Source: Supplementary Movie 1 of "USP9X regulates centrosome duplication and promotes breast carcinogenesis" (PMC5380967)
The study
The authors study USP9X, an enzyme that removes ubiquitin from proteins, and CEP131, a centriolar satellite protein, in cultured human cells. They raise or lower the level of each and examine centrosomes and cell division.

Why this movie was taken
To follow living cells through division when these proteins are altered. The cells are human U2OS cells stably expressing dsRed-H2A (red, histone, marks chromatin) and a GFP-tagged tubulin (green; the tubulin type is garbled in the caption, so alpha or gamma is not certain). They were transfected with FLAG-USP9X or FLAG-CEP131 to overexpress the protein, together with control siRNA or CEP131 siRNA. Imaging used a 40x objective with one image every 4 min. The file opens with a text title card and many of its frames are repeats. It probably shows several conditions one after another, but their order is not given in the caption. No clock or scale bar is visible in the two frames checked.

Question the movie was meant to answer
How do the chromatin and tubulin signals behave as cells divide, and does this differ between the conditions?

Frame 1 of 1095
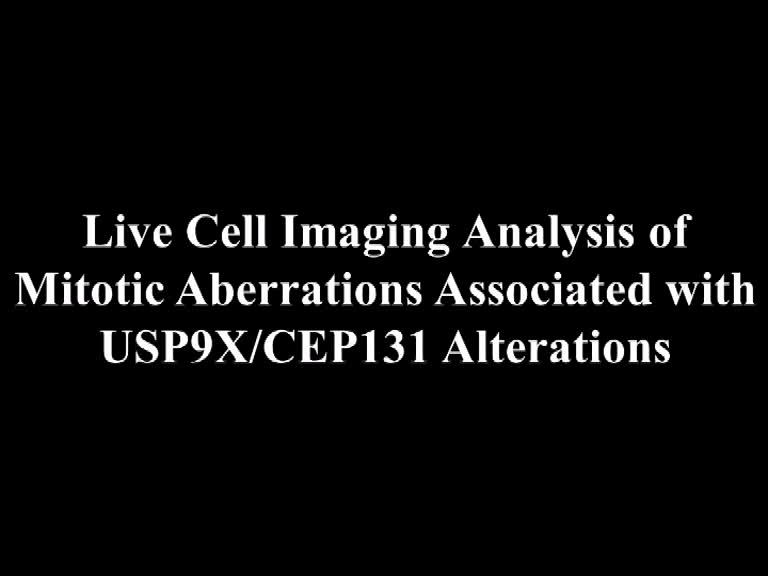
The system is the dividing human U2OS cell, an osteosarcoma line, and in particular the centrosomes that organise its spindle. A normal cell enters mitosis with two centrosomes, each a pair of centrioles within pericentriolar material that nucleates microtubules. They form the two spindle poles, chromosomes attach to both and align at the metaphase plate, and anaphase draws sister chromatids into two equal sets. CEP131 resides in centriolar satellites, granules that move proteins to and from the centrosome. USP9X strips ubiquitin from its targets, which often spares them from the proteasome; CEP131 may be one such target, and the CEP131 siRNA can test whether effects of excess USP9X require it. In other work, surplus centrosomes produce multipolar spindles, or cluster into two poles yet leave chromosomes lagging.

DsRed-H2A will report chromosome condensation, alignment and segregation. The GFP-tubulin will show spindle microtubules if it is alpha-tubulin, or mainly centrosomes and spindle poles if gamma. At 4-minute intervals, mitotic stages should be resolved but not fast microtubule dynamics.

No cell is visible yet: the frame is a title card announcing mitotic aberrations associated with USP9X/CEP131 alterations. That states the authors' conclusion, so the cells' starting state and any defect remain to be seen.

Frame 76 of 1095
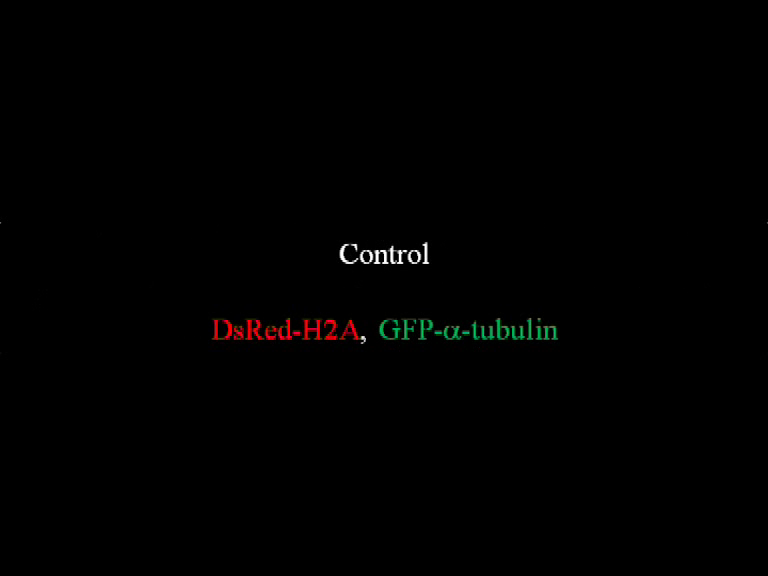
The control cells come first, and they should set the baseline for this line: U2OS cells with USP9X and CEP131 presumably at their usual levels, although the card says only "Control" and does not name the plasmid or siRNA used. No cell has appeared yet, so nothing can be said about how they divide.

The card does settle the earlier doubt about the reporter: it is GFP-α-tubulin. Alpha-tubulin is half of the dimer that builds every microtubule, so the signal should show the interphase network and then the whole spindle, with poles brightest where microtubule ends converge. It does not label centrioles or pericentriolar material directly. Extra centrosomes would therefore have to be inferred from extra poles or asters, and centrosomes clustered into one pole could pass unnoticed. U2OS is also a chromosomally unstable cancer line, so an occasional segregation error in a control cell would not be surprising.

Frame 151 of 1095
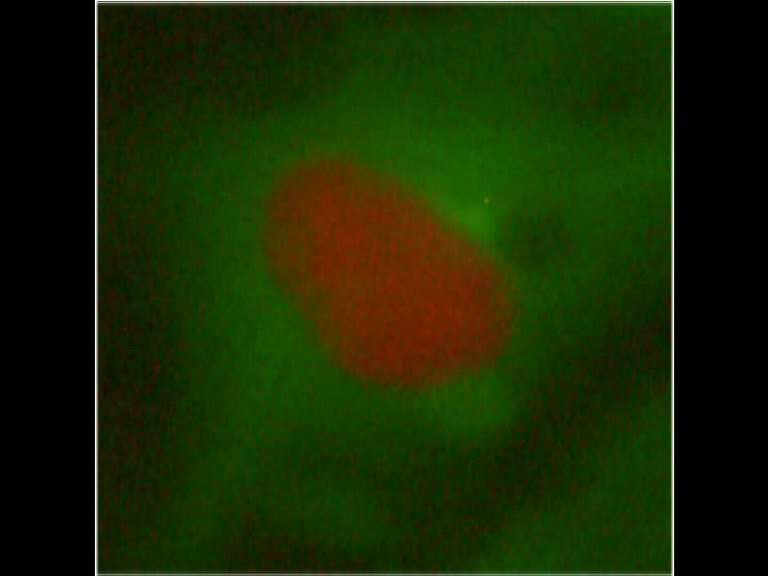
The control cell is in interphase, with its nuclear envelope apparently still closed and its microtubules arranged for the spread cell, not yet rebuilt into a spindle. DsRed-H2A fills a smooth oval nucleus fairly evenly, without condensed threads, so the chromatin is still decondensed. GFP-α-tubulin surrounds the nucleus but looks weaker within it, as expected while the envelope keeps tubulin dimers out of the nucleoplasm.

Tubulin is most concentrated in a patch against one side of the nucleus. This is probably where microtubules converge on the centrosome, although a thicker perinuclear region of cytoplasm could look similar in this blurred image. The patch cannot show whether the centrosome has duplicated. The cell was presumably chosen because it later divides, so it may be in G2, but nothing here distinguishes G2 from earlier interphase. The first mitotic signs to expect are chromatin condensation, cell rounding and tubulin gathering into two asters.

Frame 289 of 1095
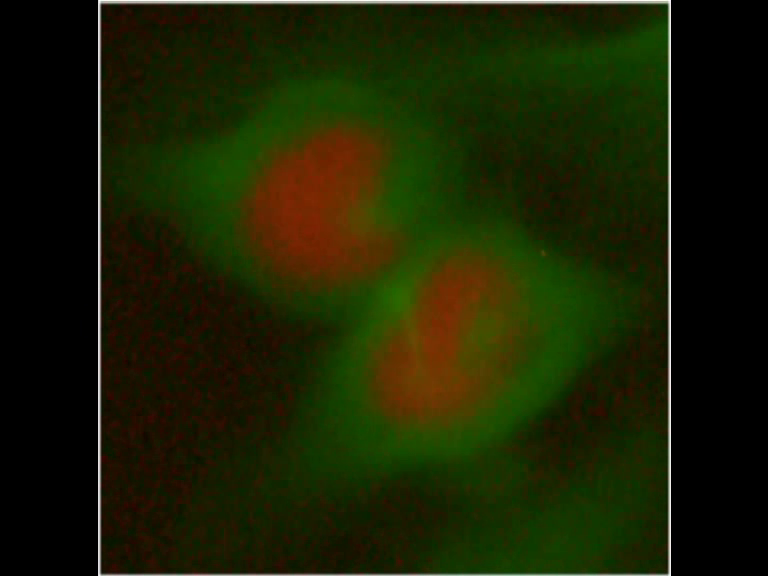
The control cell has completed a bipolar division, giving the baseline: two poles, one aligned plate, two similar chromatin sets. Before the nuclear envelope broke down, tubulin gathered into two foci, one over the nucleus and one at its edge, consistent with separated centrosomes. The cell then rounded as its interphase microtubules gave way to a two-poled spindle, and scattered chromosomes aligned into a plate. That alignment probably satisfied the spindle checkpoint, allowing cohesin cleavage and anaphase. Each distinct image is held for about eight file frames, so if successive images are 4 min apart, the plate began to split about 24 min after the envelope had broken down.

The sister sets moved apart without a visible laggard or bridge, although blur could hide a small one. Microtubules between them formed a central spindle, which the cleavage furrow squeezed into a narrow waist. Now the daughters are respreading, their larger, dimmer nuclei show decondensing chromatin, and only faint tubulin remains between them; whether abscission is complete cannot be seen. The nuclear indentations are probably telophase shape not yet smoothed out.

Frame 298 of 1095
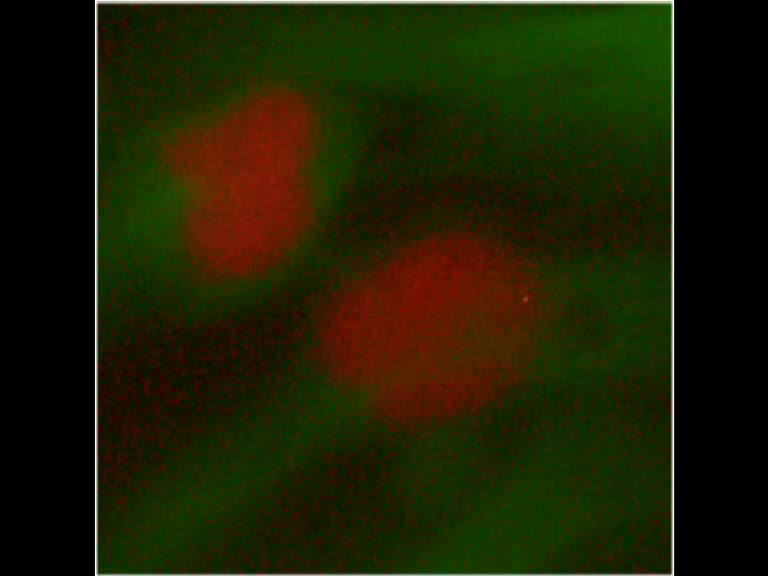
The daughters now look like flattened interphase cells, probably in G1, assuming these are the same two cells: the change comes in one abrupt step, so the movie probably skips ahead in time. The nuclei lie farther apart, and the lower one has grown into a broad oval. Chromatin decondensation, nuclear import and cell flattening would all enlarge a nucleus. Its larger area therefore does not show that it received more DNA.

GFP-α-tubulin is much dimmer around both nuclei, probably because respreading thins the cytoplasm, though a focus shift could contribute. The bright tubulin between the daughters is gone, which fits dismantling of the midzone, but abscission remains unresolved. No micronucleus is visible, supporting clean segregation within this resolution.

The lower nucleus has largely lost its deep indentation, as expected of a telophase remnant. The upper one is still lobed, with a notch now facing away from its sister, so its shape needs another explanation, possibly local cytoskeletal pressure or nuclear rotation.

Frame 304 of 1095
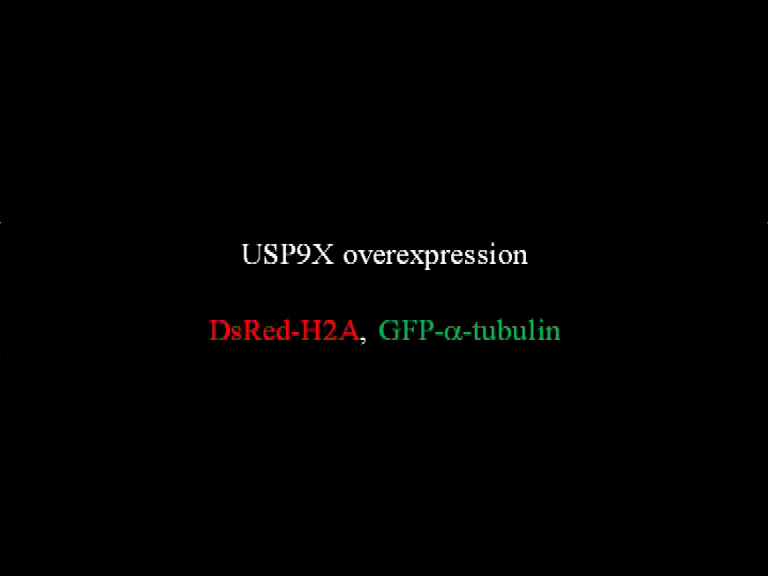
The system now changes to U2OS cells carrying extra USP9X, so their deubiquitinase activity is presumably above the control level. The control sequence ended with two interphase daughters; no USP9X-overexpressing cell has appeared yet, and the card names neither the siRNA nor the expression level in the cell chosen.

If excess USP9X stabilises CEP131 and this promotes centrosome duplication, the error would arise in interphase, before the spindle forms. The cell should then enter mitosis with more than two tubulin foci, and the spindle could have three or more poles or pass through such a stage before its poles cluster.

USP9X has other targets, however. In U2OS cells its catalytic activity reinforces the spindle checkpoint by slowing turnover of the mitotic checkpoint complex (PMC5917450), so extra USP9X might lengthen mitosis without touching centrosomes. An earlier report tied it to survivin, part of the complex that corrects chromosome attachments, but depleting USP9X in U2OS did not lower survivin (PMC5917450), so that link is less certain here. Misaligned or lagging chromosomes on a spindle that was two-poled throughout would therefore not by themselves implicate centrosomes or CEP131.

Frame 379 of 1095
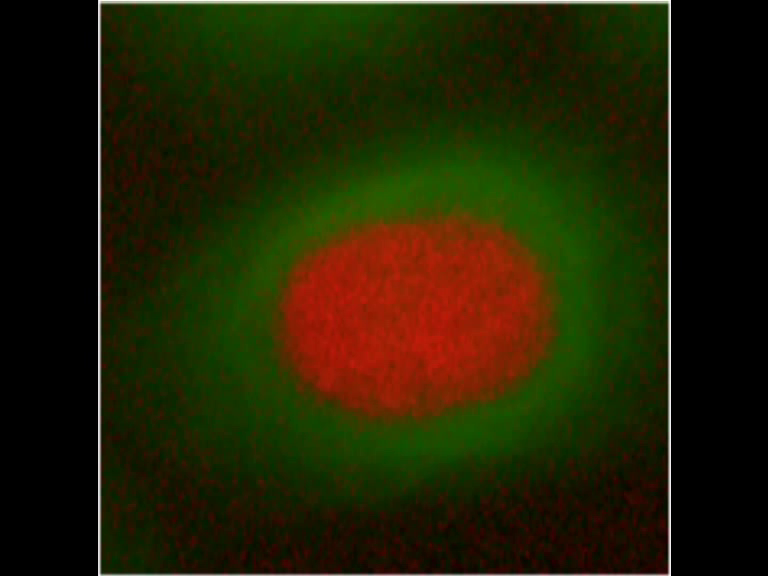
The USP9X-overexpressing cell starts in interphase, much as the control did. DsRed-H2A fills a single, smooth oval nucleus without condensed threads, and GFP-α-tubulin is largely excluded from it, so the envelope is probably intact. The faint mottling in the chromatin is no stronger than the image noise and should not be read as early prophase. No micronucleus or lobing is visible, so this nucleus carries no obvious mark of an earlier faulty division.

Tubulin forms a diffuse band around the nucleus, somewhat stronger along one long side, but without the distinct perinuclear patch seen in the control. That does not mean the centrosome is missing or altered: it may lie out of focus, or its microtubules may be lost in the surrounding network. Any surplus centrosomes may already exist, since interphase centrosomes usually sit close together and this reporter would not separate them. The informative moment will be mitotic entry, when centrosomes nucleate more microtubules and the asters can be counted.

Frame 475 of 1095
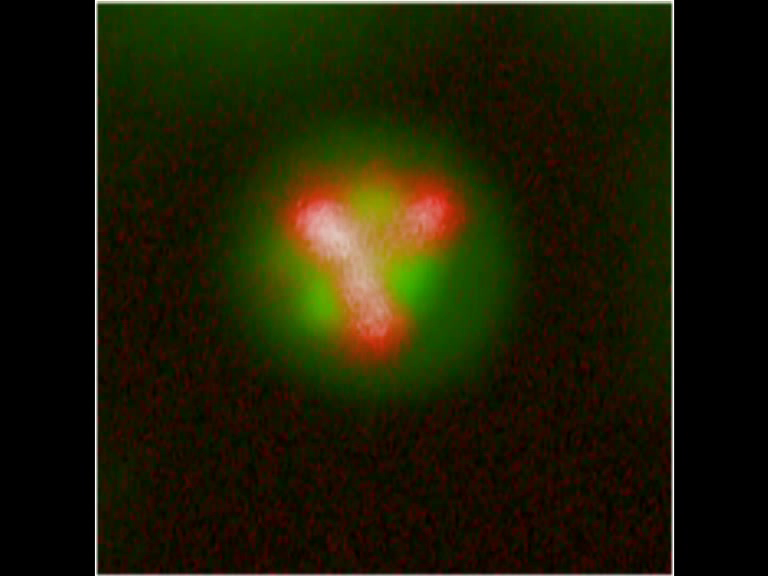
The USP9X-overexpressing cell has entered mitosis and built a spindle with three poles, unlike the control's two. Its chromatin condensed, the cell rounded, and tubulin first gathered into one broad, bright mass and a smaller one across the chromosomes. The broad mass then lengthened and resolved into two foci. Chromosomes now form a Y-shaped plate with a tubulin focus between each pair of arms, as expected if sister kinetochores attach to different pairs among three poles.

The broad mass probably held two microtubule-organising centres that moved apart, perhaps driven by kinesin-5. Its size early in mitosis favours surplus centrosomes made beforehand, but pole fragmentation or premature centriole separation could also yield a third focus, and an earlier failed cytokinesis could supply extras. Alpha-tubulin cannot distinguish these.

Anaphase has not begun. A tripolar plate can satisfy the checkpoint, so the cell may either divide three ways or cluster its poles first.

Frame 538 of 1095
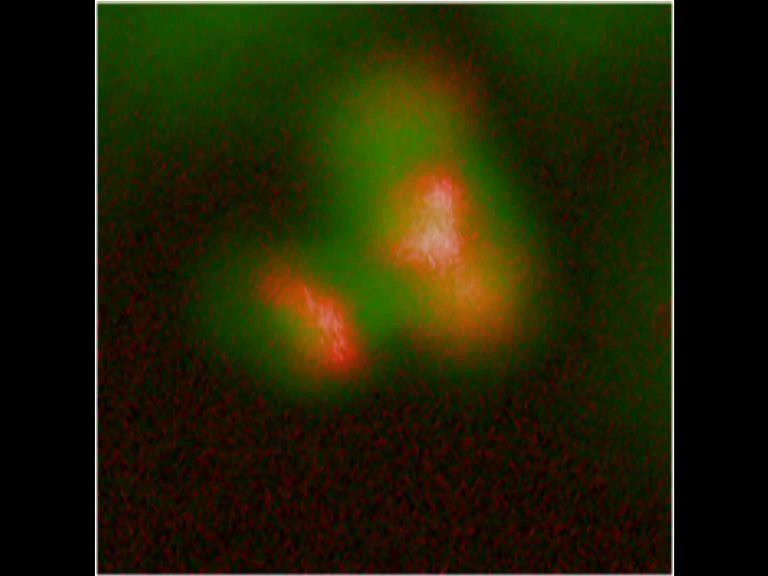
The USP9X-overexpressing cell has left metaphase and is dividing unequally, probably three ways. The Y-shaped plate persisted at first, with its three tubulin foci. One focus then faded, leaving a bar of chromatin between two poles, which could suggest clustering. Blurred chromatin remained beside that bar, however, so the spindle more likely tilted and carried the third pole out of focus; transient clustering cannot be excluded.

Anaphase came late: if successive distinct images are 4 min apart, about 68 min after the envelope broke down, against about 24 min in the control. A tripolar spindle probably takes longer to attach every chromosome and so keeps the checkpoint active; multipolar RPE1 cells are reported to take twice as long to reach anaphase (cited in PMC2719800). Extra USP9X might also prolong the arrest itself, since USP9X reinforces the checkpoint in U2OS cells (PMC5917450).

One compact chromatin set now lies in its own lobe, while the rest forms a larger, irregular mass extending into a second lobe, with only faint chromatin signal in a third. Tubulin between the separated masses fits a central spindle, which helps direct RhoA-driven furrowing; three poles would specify several furrows, matching the three-lobed outline. Sisters pulled along different pole pairs should produce aneuploid daughters, but blurred areas cannot measure DNA content. Furrows can still regress, so the final number of cells is undecided.

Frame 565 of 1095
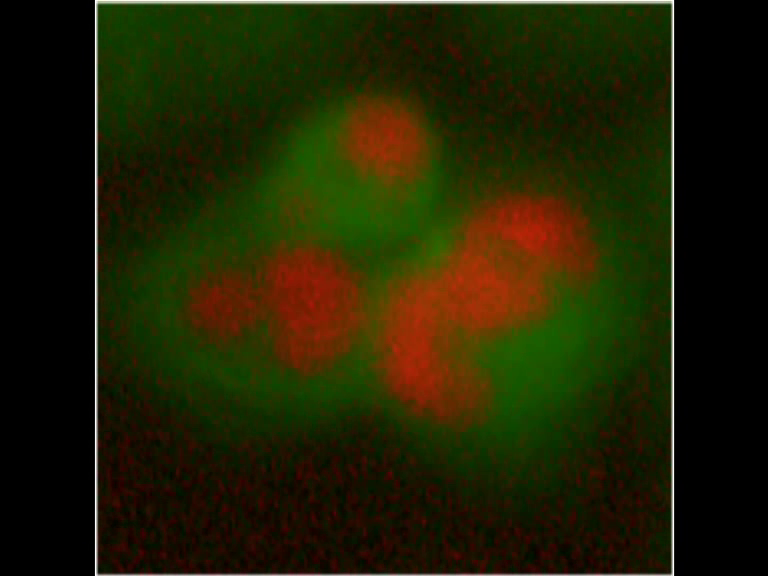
The USP9X-overexpressing cell is leaving mitosis as three unequal, rounded bodies. The third, which showed only faint chromatin before, now has a small nucleus, so chromatin did reach it and three-way segregation is better supported. Furrows deepened first; chromatin then lost its compact brightness and spread as the bodies began to flatten, consistent with Cdk1 inactivation and nuclear reassembly.

The nuclei are misshapen as well as unequal. One body holds a round nucleus beside a smaller one, and the largest holds a bent, multilobed mass. Nuclear envelopes probably formed around chromosomes that never gathered into a single cluster, whereas the control's sister sets had stayed compact. Chromatin seemed continuous between these two bodies before a narrow gap appeared, which could reflect a bridge or just overlap in this blurred view.

Tubulin persists where the three bodies meet, probably midzone remnants. The furrow between the two larger bodies is now indistinct, so regression there, leaving a binucleate cell, remains possible.

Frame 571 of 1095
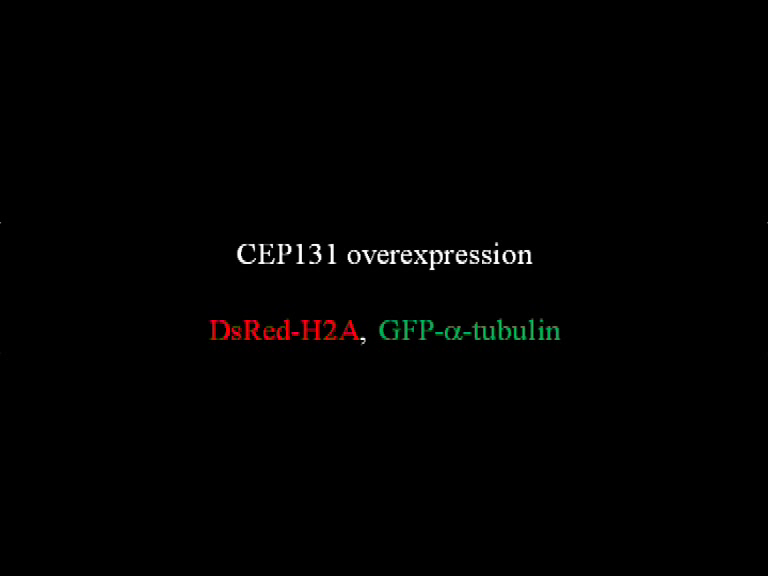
The test now moves to U2OS cells with extra CEP131, but none has appeared yet. The USP9X-overexpressing cell was last seen as three unequal bodies with misshapen nuclei, so whether they finally separated remains unknown.

If USP9X disturbs division by sparing CEP131 from degradation, raising CEP131 directly should bypass that step and also give more than two poles. In other work, centriolar satellites help deliver proteins that bring CDK2 to the centrosome and promote centriole duplication, so excess CEP131 could plausibly drive overduplication before mitosis. It might instead disturb satellite traffic and weaken pole integrity, letting poles fragment later.

A multipolar spindle would therefore suggest that CEP131 is sufficient, without showing that USP9X needs it; that requires extra USP9X combined with CEP131 depletion. One selected cell also cannot give a frequency, particularly in a chromosomally unstable line.

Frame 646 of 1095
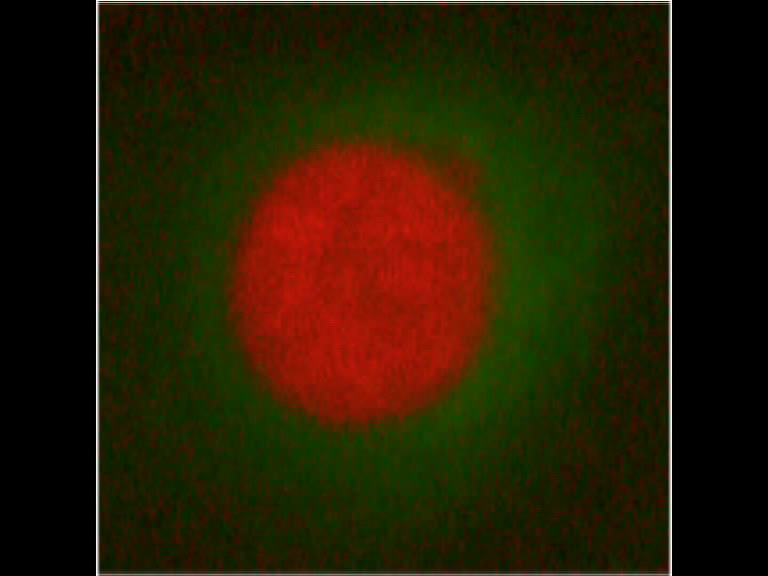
The CEP131-overexpressing cell also starts in interphase, so any effect of extra CEP131 on its spindle has yet to show. DsRed-H2A fills one large, nearly round nucleus without condensed threads, and GFP-α-tubulin lies mainly outside it, consistent with an intact envelope. The slightly dimmer chromatin patches are probably nucleoli, which contain little histone-bound DNA. The nucleus looks large, but without a scale it cannot be used to infer G2 or extra DNA.

A faint shoulder of DsRed-H2A sits against one edge of the nucleus. It could be a small bleb or micronucleus left by an earlier segregation error, which would not be surprising in this unstable line, or just an out-of-focus part of the nucleus.

Tubulin is diffuse and somewhat stronger on one side, with no distinct focus. As in the USP9X cell, centrosome number therefore cannot be judged before mitotic asters form.

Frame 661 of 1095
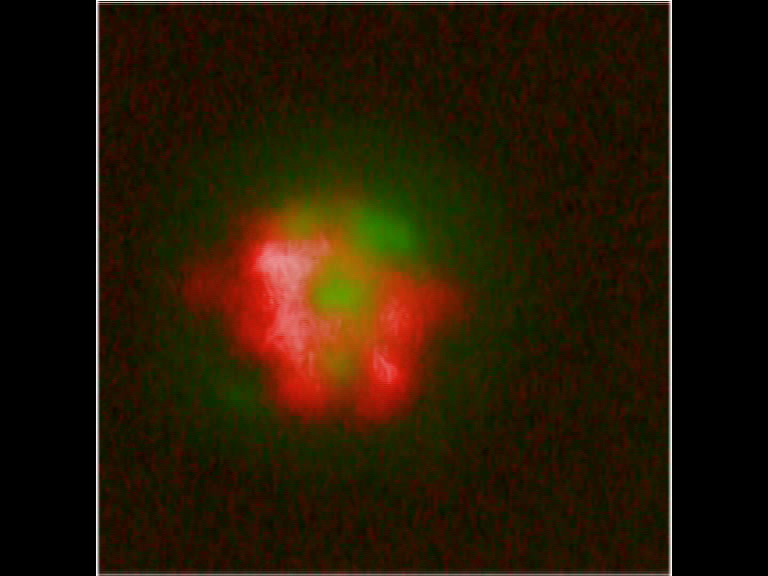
The CEP131-overexpressing cell has entered mitosis and is probably assembling a spindle with more than two poles. Its chromatin first condensed inside a smaller, brighter nucleus with coarse texture, while tubulin stayed mostly outside, as in prophase. A small tubulin spot over the middle of that nucleus may have been a maturing centrosome lying above or below it.

The envelope has now evidently broken down: tubulin lies among lobed, highly condensed chromosomes, and the surrounding network has dimmed as dimers are redeployed. Two foci are clear, one amid the chromatin and one at its edge. Weaker patches sit in a cleft between chromatin lobes, at another edge and farther out, so three to five organising centres are possible. Chromosomes flanking these patches fit capture from several directions.

This resembles the USP9X cell and suggests that extra CEP131 may be sufficient. The weaker patches could still be out-of-focus microtubule bundles or transient asters that later cluster, and surplus centrosomes remain indistinguishable from fragmented poles.

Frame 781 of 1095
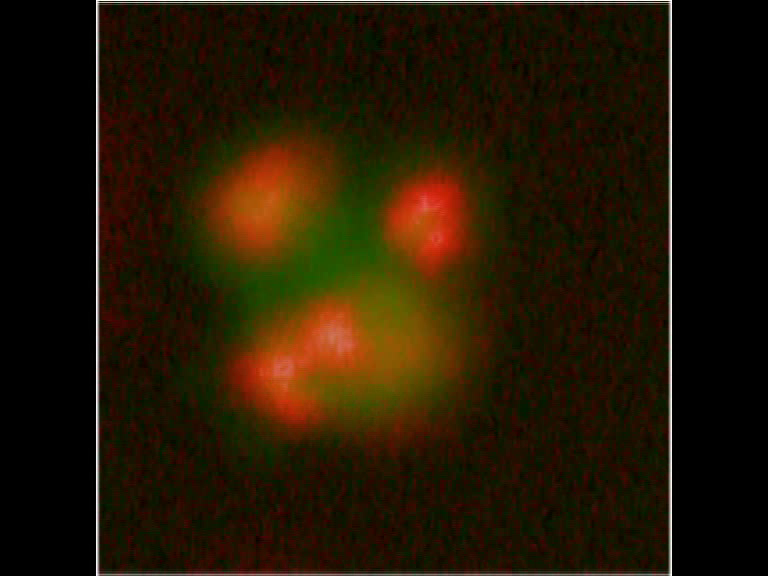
The CEP131-overexpressing cell has held a multipolar spindle and gone through anaphase, pulling its chromatin into at least three and probably four sets. Its chromosomes formed a branched plate with at least three tubulin foci lodged between the arms. One focus stretched out, rounded into a single bright spot, then broadened again. Two poles may have clustered briefly, or the spindle may have tilted so that one pole lay over another. Either way, the poles did not settle into two.

The sets first parted while the cell was still round, two compact and two blurred, indicating cohesin cleavage after the checkpoint was probably satisfied. If successive distinct images are 4 min apart, this came about 56 min after the envelope broke down, roughly twice the control's 24 min. As in the USP9X cell, the delay fits a checkpoint kept active while many poles compete for kinetochores, and here extra USP9X was not directly supplied. One set is now small and compact, another lies out of focus, and the third is irregular, next to a broad haze that is probably the fourth. Tubulin between them fits central-spindle microtubules.

These sets are probably aneuploid. Extra CEP131 thus looks sufficient for multipolar division in this one cell, but surplus centrosomes and fragmented poles remain indistinguishable. No completed furrow is visible yet.

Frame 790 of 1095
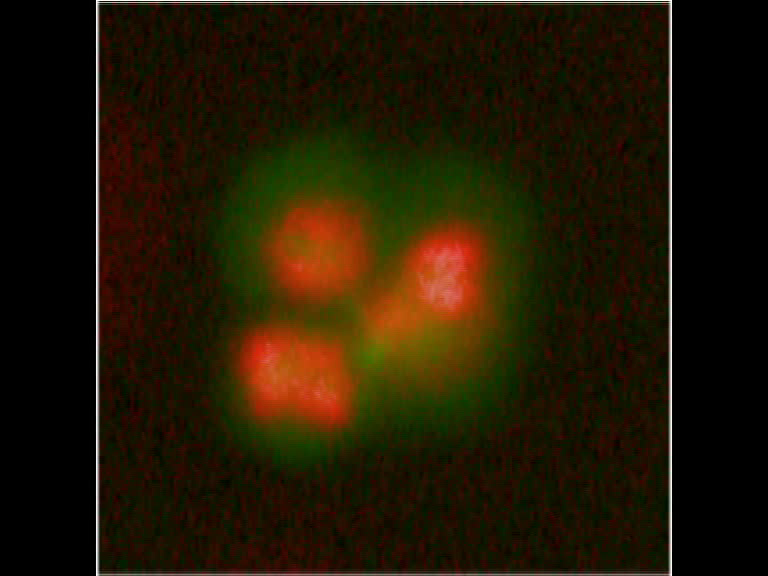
The CEP131-overexpressing cell has moved from anaphase into cytokinesis, apparently splitting into three bodies around at least three chromatin masses. The change comes in one step, so the furrows' order is unresolved. Tubulin no longer fills the space between the sets: a dark gap separates two of them, and a small tubulin spot remains where the bodies meet, probably midzone microtubules bundled by converging furrows. Tubulin now also extends around the outer sides of the masses, consistent with microtubules regrowing into the cytoplasm as Cdk1 activity falls.

One chromatin mass has become rounder and more even, suggesting early nuclear reassembly, while another is bilobed. The earlier haze now looks more like a fourth, out-of-focus set. It lies beside the brightest mass, seemingly in the same body, and tapers toward the junction. That could leave a binucleate daughter or chromatin caught in the furrow, although overlap in depth could look the same. Abscission cannot be judged yet.

